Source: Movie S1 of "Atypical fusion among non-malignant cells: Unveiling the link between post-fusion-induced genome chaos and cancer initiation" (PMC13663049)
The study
The authors co-culture two populations of human M13SV1 breast epithelial cells, one expressing H2B-GFP and the other H2B-mCherry, select hybrid clones that arose by spontaneous fusion and carry both labels, and follow these clones over many passages.

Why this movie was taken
It is part of the high-resolution 3D live imaging of dividing hybrid cells. Cells were synchronised with a double thymidine block and stained with Tubulin Tracker Deep Red for microtubules. Confocal z-stacks (63x oil objective, 0.25 µm slices, 37 °C) were taken over up to 24 h, deconvolved and rendered in 3D. The solid red, orange or yellow surfaces are presumably H2B-labelled chromatin and the magenta haze presumably tubulin; the paper does not give the colour key, so differences between red and yellow should not be over-read. One panel, with an XYZ orientation cube. Scale bar 10 µm. Clone, passage and frame interval are not stated, and no clock is printed.

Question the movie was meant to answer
How do the chromosomes and microtubules of a hybrid cell behave as it goes through mitosis?

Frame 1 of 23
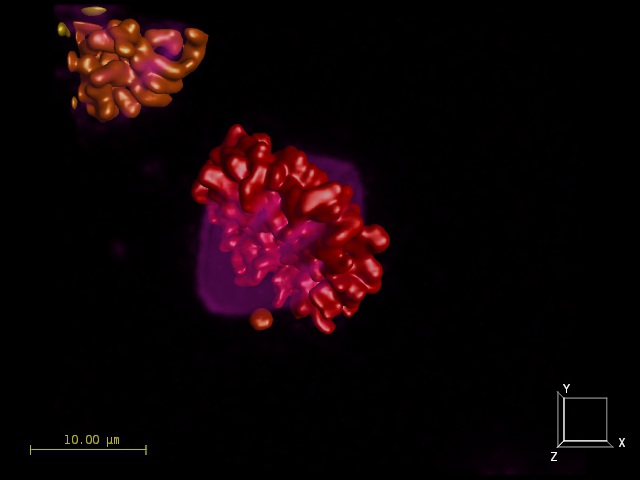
A hybrid M13SV1 cell carries chromosomes from two fused parents, so at mitosis it must handle an enlarged, probably near-tetraploid set, and possibly extra centrosomes as well. Normally, microtubules from two poles capture the kinetochores and gather the chromosomes at the equator. The spindle checkpoint then holds back anaphase until every kinetochore is attached. The movie tests whether a hybrid can do this with one bipolar spindle and divide its chromatin evenly; in other tetraploid cells, multipolar spindles are common, especially when p53 is impaired (PMC3208627).

The central cell is already in mitosis, in late prometaphase or early metaphase. Its H2B-labelled chromatin has condensed into stubby, separate arms, packed into a broad, uneven band nearly 20 µm long. Tubulin lies on both faces of the band. On the face toward the viewer, thick strands fan out from a broad, blunt spindle end and run between the arms into the middle of the band, as bundles of kinetochore and interpolar microtubules would, as if the chromosomes ringed a tilted spindle. This suggests two poles, though neither narrows to a sharp focus and single microtubules are not resolved.

A chromatin body about 2 µm across lies apart from the band, at the edge of the tubulin signal. It could be an unaligned chromosome, a micronucleus or debris. The neighbouring cell, cut off by the imaged volume, has thick, coiled chromatin threads without a plate, so it is probably in prophase or early prometaphase.

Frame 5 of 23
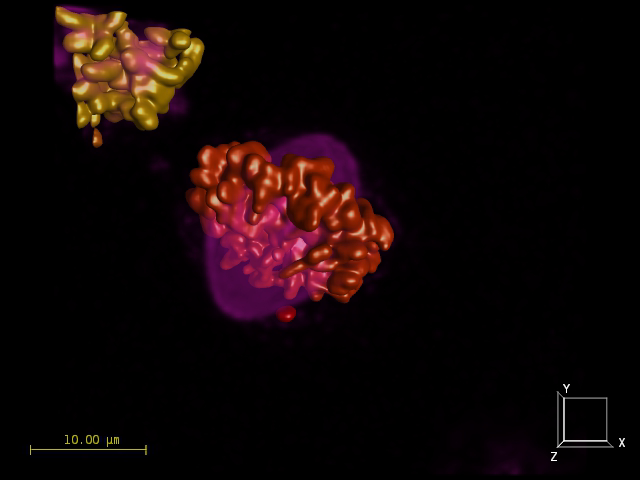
The hybrid cell is still congressing its chromosomes and has not entered anaphase. Its chromatin has gathered into a tighter, tilted ring, and most of the arms that splayed outward have drawn in or merged with the ring, though the rendering threshold may add to this smoothing. Kinetochore pulling and the outward push of chromokinesins on chromosome arms probably do this work together. A ring around a tubulin-filled core is common in prometaphase of other human cells, so I now favour prometaphase over metaphase, and a few arms still point into the opening.

Tubulin keeps two opposite lobes about 18 µm apart, so the spindle still looks bipolar and has not elongated. The lobes and ring have turned together by roughly 15°, perhaps through astral microtubules pulled by cortical dynein, or through the whole rounded cell rolling.

The detached chromatin body has shifted in the same direction without joining the ring, which weakly favours it belonging to this cell. The neighbour still has thick, coiled chromosomes and no plate.

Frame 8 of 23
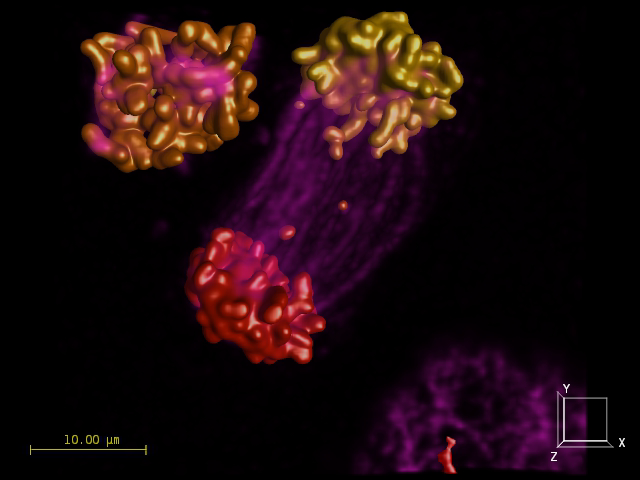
The hybrid cell has entered anaphase and pulled its chromosomes into two sets on one bipolar spindle, so checkpoint release and separase cleavage of cohesin have presumably occurred. The chromatin first spread into a wide, open arrangement of smaller arms, probably sisters just parting. The sets then moved about 15 µm apart, and are now about 22 µm apart, centre to centre. Tubulin now runs between them in long parallel bundles, as expected when antiparallel microtubules, crosslinked by PRC1 and slid by kinesins, elongate the spindle in anaphase B.

Several arms and separate chromatin pieces trailed in the gap early on. Most have since cleared, probably by rejoining a set, but a few small bodies remain, and arms still trail from the upper set. These may be lagging chromosomes or fragments, possible sources of micronuclei, though thin links below the rendering threshold could be missed. The earlier detached body was still outside the chromosomes when they first spread, near the lower spindle end and now two-lobed, which could be an unaligned chromosome with its sisters parting. It vanished as the lower set moved over that place, so it may have been gathered in or hidden.

The ring I called prometaphase may already have been near metaphase. The neighbour's chromosomes now surround a tubulin-rich core without a plate, supporting prometaphase.

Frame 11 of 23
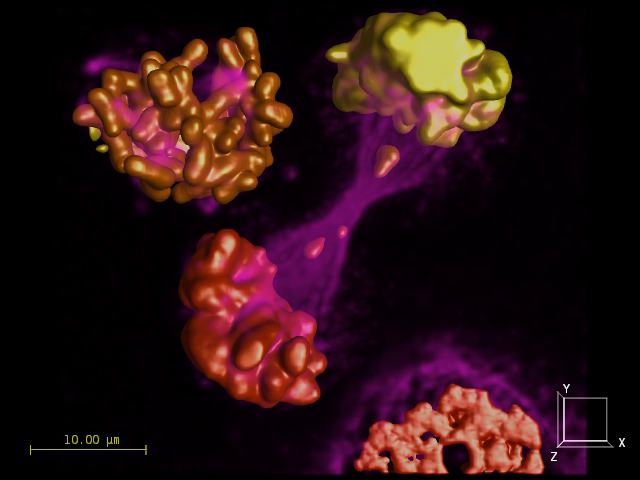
The hybrid cell has gone from anaphase into cytokinesis and telophase. A cleavage furrow has presumably squeezed the central spindle: its broad parallel bundles, roughly 12-14 µm across, narrowed abruptly to a waist about 3 µm wide, then changed little. The actomyosin ring is unlabelled, so the microtubules report its work indirectly. Centralspindlin and RhoA normally place this ring midway between the chromatin sets, which are now about 26 µm apart.

In both daughters the separate arms have merged into smoother lobes, probably through chromosome clustering and early decondensation as nuclear envelopes re-form. The upper set is clipped by the imaged volume, so sizes cannot be compared.

Two small chromatin bodies persist in the bridge, and a third has separated from an arm that trailed from the upper set; any could become a micronucleus.

The neighbour's tubulin has gathered into three main foci, about 9-12 µm apart in projection, with chromosomes between and around them and no plate. This raises the possibility of a tripolar spindle, known in other cells with extra centrosomes, although foci seen in projection are not proven poles. In a third cell, a netlike tubulin array surrounds chromatin that appears first as a mesh and then fills in, probably an interphase nucleus coming into the imaged volume or crossing the rendering threshold.

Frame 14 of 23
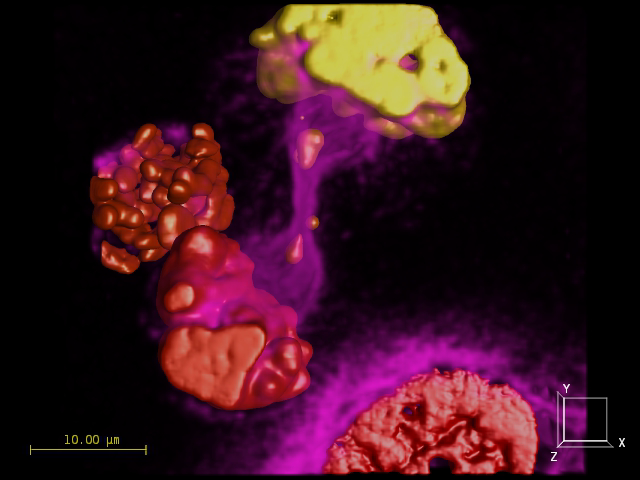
The hybrid's daughters are drawing their shared microtubules into an intercellular bridge, as in late cytokinesis. The short waist has become a cable a little over 2 µm wide and about 5 µm long, with tubulin flaring into both cells. Furrow ingression has probably bundled the remaining central-spindle microtubules toward a midbody, though none is resolved and abscission is not seen. The bridge swings nearly upright as the upper daughter shifts about 5 µm, while the chromatin sets move no farther apart, so spindle elongation has probably ended.

Both chromatin masses are smoother and increasingly cut by the volume boundary, through nuclear swelling, cell movement or focus drift. Two chromatin bodies remain at opposite bridge ends, so each daughter may inherit one; a smaller body stays beside the bridge. The lower body's taper toward the bridge could reflect tension.

The neighbour keeps three tubulin foci and still forms no plate, so the tripolar possibility stands. Its chromosomes then move about 5 µm toward the lower daughter in one step, while the daughters and bridge bodies barely move that way, so this is movement of the neighbour rather than field drift. They look more compact, partly because the volume edge now cuts them. The third cell's chromatin fills into a dome surrounded by abruptly brighter tubulin, as an intact interphase nucleus would when entering the volume.

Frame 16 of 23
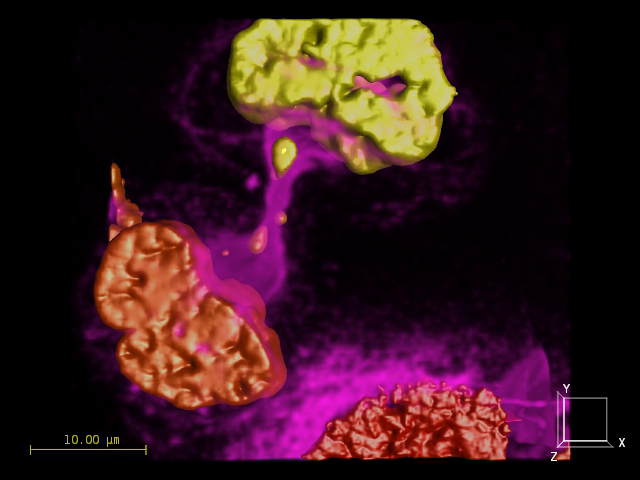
The daughters remain joined while their nuclei rebuild. The bridge cable still runs unbroken into both cells, about 2 µm wide, so abscission has not occurred. The imaged volume now cuts deeper through both nuclei, exposing pitted chromatin where the cut faces were smoother and more solid. This fits decondensation opening chromatin-poor spaces, though weaker H2B signal near the threshold could look similar. The lower nucleus is two-lobed and the upper keeps a hole containing tubulin, perhaps traces of ring-shaped chromosome sets enclosed during telophase.

Faint curved tubulin around the upper daughter suggests an interphase array re-forming. The main chromatin bodies in the bridge stay outside both nuclei, making micronuclei more likely. In other mammalian cells, chromatin lagging in the bridge can delay abscission through Aurora B (PMC8699595); that is untested here.

The neighbour's chromosomes almost leave the volume, so whether its three tubulin foci become spindle poles cannot be followed. Part of this exit is field drift, because the daughters, the bridge bodies and the third nucleus shift roughly 2-3 µm the same way.

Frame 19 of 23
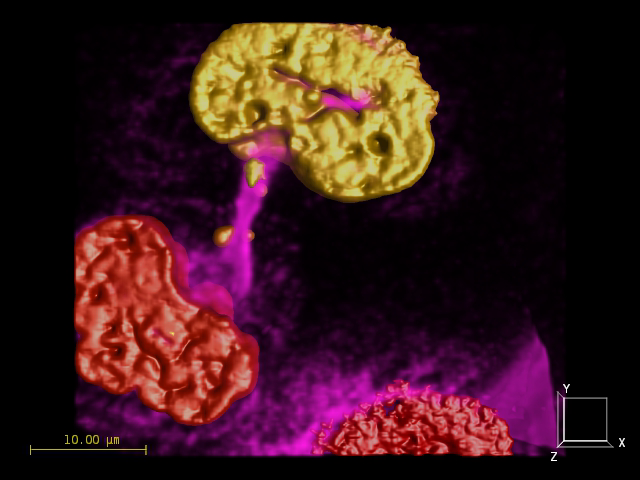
The daughters remain joined while their nuclei move toward an early G1 form. The upper nucleus widens by roughly 1.5-2 µm and its chromatin opens into a coarser network, which fits import-driven swelling and decondensation, although the volume boundary also cuts deeper and exposes parts that lay behind it. The lower nucleus becomes more coarsely pitted but does not measurably enlarge, and it begins to leave the volume at its outer side, so swelling is not shown there. Rounded chromatin-poor pits that persist in the upper nucleus could be re-forming nucleoli, but no nucleolar marker tests this. Its tubulin-containing hole persists as an elongated slit, perhaps a channel left by ring-shaped segregation.

Between the cells, the bridge is slightly slimmer, its tubulin is brighter and the flare into the lower daughter fades, as if the flaring microtubules are being gathered into the cable or lost. The cable is still continuous, so abscission is not seen. The chromatin bodies stay outside both main nuclei: the upper becomes smaller and irregular, with the small knob that overlapped it earlier now visible beside it, while the lower sits beside the cable opposite the small bead that has been there since anaphase. Micronuclei remain likely, but an envelope around them is unproven.

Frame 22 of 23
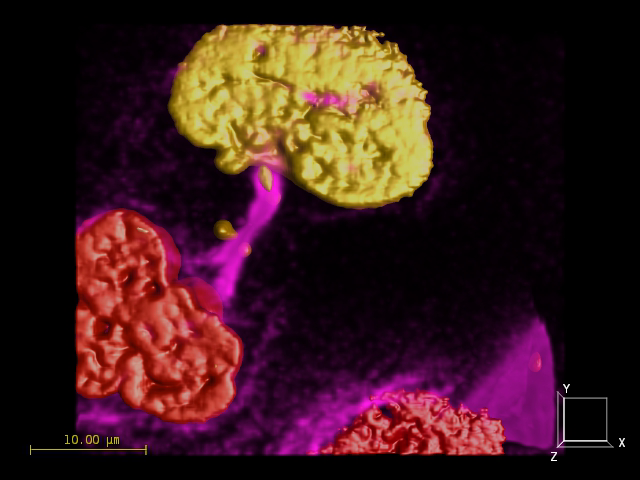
The daughters are still in late telophase or early G1, joined by an unbroken microtubule bridge, so abscission has still not occurred. The bridge slants toward the lower daughter as that nucleus shifts about 1.5 µm away and partly leaves the volume, and the bridge tubulin forks there into two strands. The daughters are probably spreading and pulling on the bridge as they re-adhere.

Both nuclei stay lobed. The upper one widens by a further 1.5 µm or so, consistent with continued swelling, and a rounded bleb stands out beside the bridge. Its tubulin-containing slit narrows to about 1 µm, perhaps as chromatin expands around it, though the cut through the nucleus also moves. Most of its larger pits have gone as that cut shifts, which weakens my nucleolus suggestion. The lower nucleus keeps its lobed outline.

The upper bridge body is now a slim spindle aligned with the cable. The lower has drawn into a teardrop pointing at the cable, while the long-lived small bead keeps its place on the opposite side. The teardrop and bead have been separate bodies since anaphase, so a shared origin would need a link too thin to be resolved. This hybrid thus segregated its chromatin on one bipolar spindle, but left some outside the main nuclei.

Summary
A dividing cell attaches sister chromosomes to opposite spindle poles, separates them, then uses a central spindle and contractile ring to make two cells. The frame interval is not stated and four frames repeat the one before (2, 4, 21 and 23), so frame numbers give order but not duration. In frames 1-5 the hybrid cell gathers condensed chromosomes into a tilted band or ring, with tubulin on both faces and thick strands running into it, consistent with prometaphase or early metaphase. In frame 6 the chromatin spreads, and by frame 8 the cell is in anaphase: two chromosome sets lie about 22 µm apart, joined by parallel microtubule bundles, with small chromatin bodies between them. By frame 11 the bundles have narrowed to a waist, presumably squeezed by an unlabelled cleavage furrow. By frame 14 they form an intercellular bridge. From frames 14 to 22 the chromatin smooths, then opens into a coarse network as two lobed nuclei rebuild, probably by envelope re-formation; only the upper one measurably widens. The bridge thins, brightens and slants but remains unbroken, and chromatin bodies persist along or beside it. Abscission is not seen.

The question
The movie answers the question partly. This hybrid divides its main chromatin into two sets on what looks like one bipolar spindle (frames 1-8), bundles its central microtubules into a bridge (frames 9-14), and rebuilds one main nucleus per daughter (frames 16-22). Segregation is imperfect, because chromatin stays outside both nuclei through frame 22. The movie cannot show whether the daughters receive equal chromosome sets: individual chromosomes and focused poles are unresolved, the volume boundary cuts the nuclei, and the surfaces are thresholded. Phase durations and the end of abscission are also missing. One division, without an unfused control, cannot show what fusion itself changes.

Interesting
1. Chromatin bodies remain in or beside the bridge (frames 8-22). Two can be followed from the anaphase gap onward, and a third pinches off an arm trailing from the upper set by frame 11. They could be lagging chromosomes, acentric fragments or pieces of a thin chromatin bridge. I am confident they stay outside the main nuclei, but not of their identity. Centromere, lamin and cGAS markers, longer imaging and staining for ultrafine bridges would help distinguish these.

2. The upper nucleus encloses a tubulin-containing hole that draws out into a slit and narrows to about 1 µm (frames 14-22). A ring-shaped chromosome set may have sealed around spindle microtubules; in other cells, doughnut-shaped nuclei enclosing cytoplasm are proposed as a marker of chromosomal instability (PMC10822581). I am moderately confident of the hole and less so of its origin, because the cut through the nucleus also moves. Labelling centrin and lamin through telophase, in uncut volumes, would test it.

3. The neighbour keeps condensed chromosomes without a plate (frames 1-14) while the hybrid goes from congression to cytokinesis, and its tubulin gathers into three main foci (frames 11-14). It may be building a tripolar spindle from extra centrosomes, and its checkpoint may be holding it; late entry, clustering of poles still to come, or a misleading projection are also possible. My confidence in the three foci is moderate, and in tripolarity low, because the cell leaves the volume before anaphase. Timed imaging with Mad2 and centrosome labels, plus checkpoint inhibition, would test this.

